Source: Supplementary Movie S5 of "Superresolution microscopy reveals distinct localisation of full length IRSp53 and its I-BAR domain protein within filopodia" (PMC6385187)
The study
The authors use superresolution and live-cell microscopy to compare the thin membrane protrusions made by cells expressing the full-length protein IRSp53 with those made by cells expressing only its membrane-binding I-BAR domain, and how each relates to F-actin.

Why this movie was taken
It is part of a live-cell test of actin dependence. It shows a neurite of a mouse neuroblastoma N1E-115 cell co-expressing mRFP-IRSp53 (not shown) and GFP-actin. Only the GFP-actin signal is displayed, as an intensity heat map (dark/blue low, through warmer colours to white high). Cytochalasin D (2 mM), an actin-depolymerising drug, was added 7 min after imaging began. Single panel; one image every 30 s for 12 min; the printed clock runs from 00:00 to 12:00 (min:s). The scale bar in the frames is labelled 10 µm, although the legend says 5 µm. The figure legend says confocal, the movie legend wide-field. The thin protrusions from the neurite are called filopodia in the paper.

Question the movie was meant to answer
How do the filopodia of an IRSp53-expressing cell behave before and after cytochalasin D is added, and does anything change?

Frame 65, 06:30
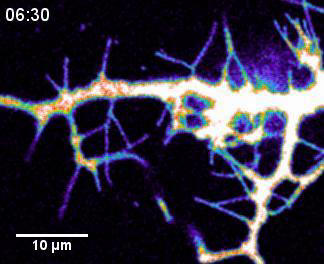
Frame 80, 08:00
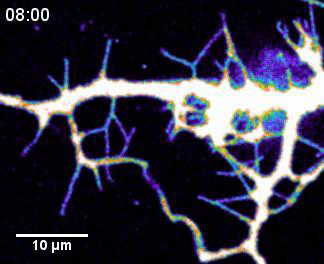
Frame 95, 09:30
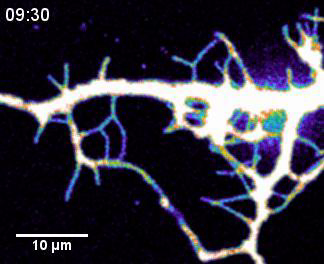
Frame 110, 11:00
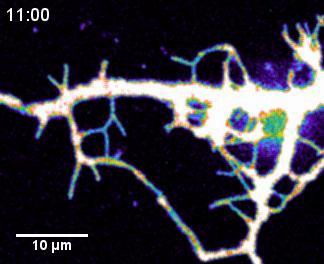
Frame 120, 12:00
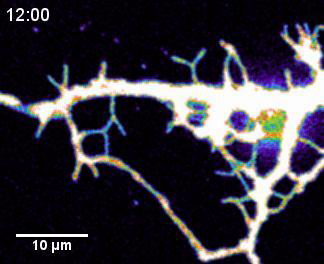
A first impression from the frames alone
Surviving filopodia gain GFP-actin after the drug, whether or not they shorten. Seen: remaining filopodia and bridges become brighter from about 09:00 to 12:00, including the left-hand pair, whose length is nearly constant. Known: cytochalasin D blocks barbed ends, so simple depolymerisation predicts dimming. Inference: candidates are actin redistributed into resistant bundles, bundle thickening or coiling, or entry of monomer. Compaction alone does not explain brightening at constant length. Focus drift or a display change could contribute, and the shaft is saturated so it cannot serve as a reference.

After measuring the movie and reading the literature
Filopodia brighten in actin after cytochalasin D
After the actin drug, all nine free thin protrusions measured in one nerve-like cell carried more labelled actin per unit length, partly because they shortened and partly, in the four that held a steady length for a while, without shortening; the cause is untested.

Tests that would settle the cause (vehicle, volume dye, z-stacks, mRFP, photoactivation) cannot be run on this file, and everything below is from one cell.

Cytochalasin D caps filament barbed ends. If filopodia then simply disassembled, those still visible should dim. They do not. After decoding the heat map (checked on synthetic filopodia), GFP-actin per unit length rises 1.8-3.1x in 9 of 9 free filopodia traced. Specks and background stay flat, so this is not a display change.

Part of it is compaction. As three filopodia shorten, density climbs roughly as the inverse of length (slopes -1.05, -0.85, -0.79), and the web below the shaft keeps its summed label while its area shrinks and it is pulled straight.

Compaction is not all. I first rejected the reader's constant-length claim by comparing before and after the drug, where the left pair does shorten. In the reader's window, 09:00-12:00, it is constant. Four of the nine filopodia have a steady-length window, and all four brighten there by 1.26-1.49x in a fixed segment: the left pair, a left-pointing arm of the upper Y, and a right-hand filopodium before it began to shorten. Their widths do not narrow, as better focus would predict.

Evidence on the other side matters. A fixed stem does not brighten (1.00) and a cross-bridge hardly does (1.09-1.13) after 09:00, so the gain is not general. One filopodium ends with less total label (0.77); another loses label in the last minute. Totals depend on the colour palette. Two right-hand filopodia were already growing before the drug. A field jump and dimming at 06:30, before the stated addition, shows that handling changed focus.

So the brightening, and its presence at constant length, are seen; the cause is not. Filament addition, thickening, unresolved coiling, monomer entry, shrinkage from a very high stated dose, and height-dependent focus remain open. In the I-BAR movie 3 of 3 protrusions brighten 1.4-1.8x, two of them at steady length, but a haze step and a brightening shaft confound it.

The paper reports shortening and pictures the brightening in Fig. 5A and 5B without comment. The nearest work opened shows actin retracting as intact filaments in axonal nanotubes. What is left is a per-filopodium record under cytochalasin D with a constant-length gain: modest, and a reason for a controlled repeat.

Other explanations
(1) Compaction alone, about 20%. Fits B, C, C2; fails for A, A2, YL and R2 in their steady-length windows, unless bundles coil or crumple below resolution inside a fixed outline.
(2) Focus or settling as the source of the constant-length gain, about 25%. For: 06:30 jump; arch and B start blurred. Against: specks flat, widths do not narrow, stem flat, shaft not rising. Filopodia may lie at a different height from specks and stem, so not excluded.
(3) Cell shrinkage or solvent effect of the stated 2 mM dose, about 20% as a contributor. For: webs pulled taut, shaft brightening in S6. Against: flat stem. No vehicle control.
(4) Monomer entry as filaments elsewhere depolymerise, about 25% as the cause of the gain. A volume-like fill should also have raised the stem; needs a volume dye.
(5) Tilting along the optical axis, about 10%; could give density rise with shortening, less easily at constant length. Needs z-stacks.
(6) Display or gain change, under 5%: specks and background flat.
(7) Simple loss of label by depolymerisation: not the net result in 8 of 9 totals, but B ends at 0.77, C falls from 44 to 27 between 11:00 and 12:00, and YL dips transiently.
The percentages overlap because rivals can act together.

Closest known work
Nearest opened: PMC13578904 (passages). In axonal membrane nanotubes actin retracts as intact filaments with local intensity build-up and helical buckling, independent of myosin II and linked to ADF/cofilin. Same: actin compacts on retraction before disassembly. Different: pulled tubes, spontaneous cycles, latrunculin abolishes the force cycles, no cytochalasin in the passages returned, no gain at constant length described there.
PMC8960877 (passages opened): filopodial shafts twist, buckle and coil, so shorten. No drug test or intensity balance in the passages read.
PMC3705140 (passages opened): NG108-15 neuroblastoma filopodia fold or collapse into themselves during growth-cone collapse; LifeAct.
PMC9068697 (passages opened): cofilactin segments bend and break filopodia; a mechanistic lead.
PMC5584170 (passages opened): latrunculin-treated yeast rings lose F-actin, a contrasting outcome.
Established knowledge, not checked in print: cytochalasins cause retraction and dense actin foci in many cells.
Left as new: a per-filopodium GFP-actin record under cytochalasin D, including a gain at steady length (4 filopodia, one cell). Not found in ten searches limited to open-access titles and abstracts.

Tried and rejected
My own first reading, that compaction explains nearly all and the pair is not constant in length, was rejected by fixed-segment measurement in 09:00-12:00. Global display change rejected by specks and background. Fixed-row traces replaced by ridge tracing, same direction. Threshold 0.2-0.4 and two palettes: density rise survives in every setting printed; length and totals for D, R1 and A2 are less stable. Far-right filopodium discarded: haze defeats tip finding. D kept in counts but flagged. Shaft as intensity reference unusable, saturated. P3 tip in S6 could not be tracked. Long arch not used: it starts out of focus. Against compaction being drug-specific: A2 shortened before the drug without gaining density, its total falling 33 to 15, though a neighbour merges into its early window.

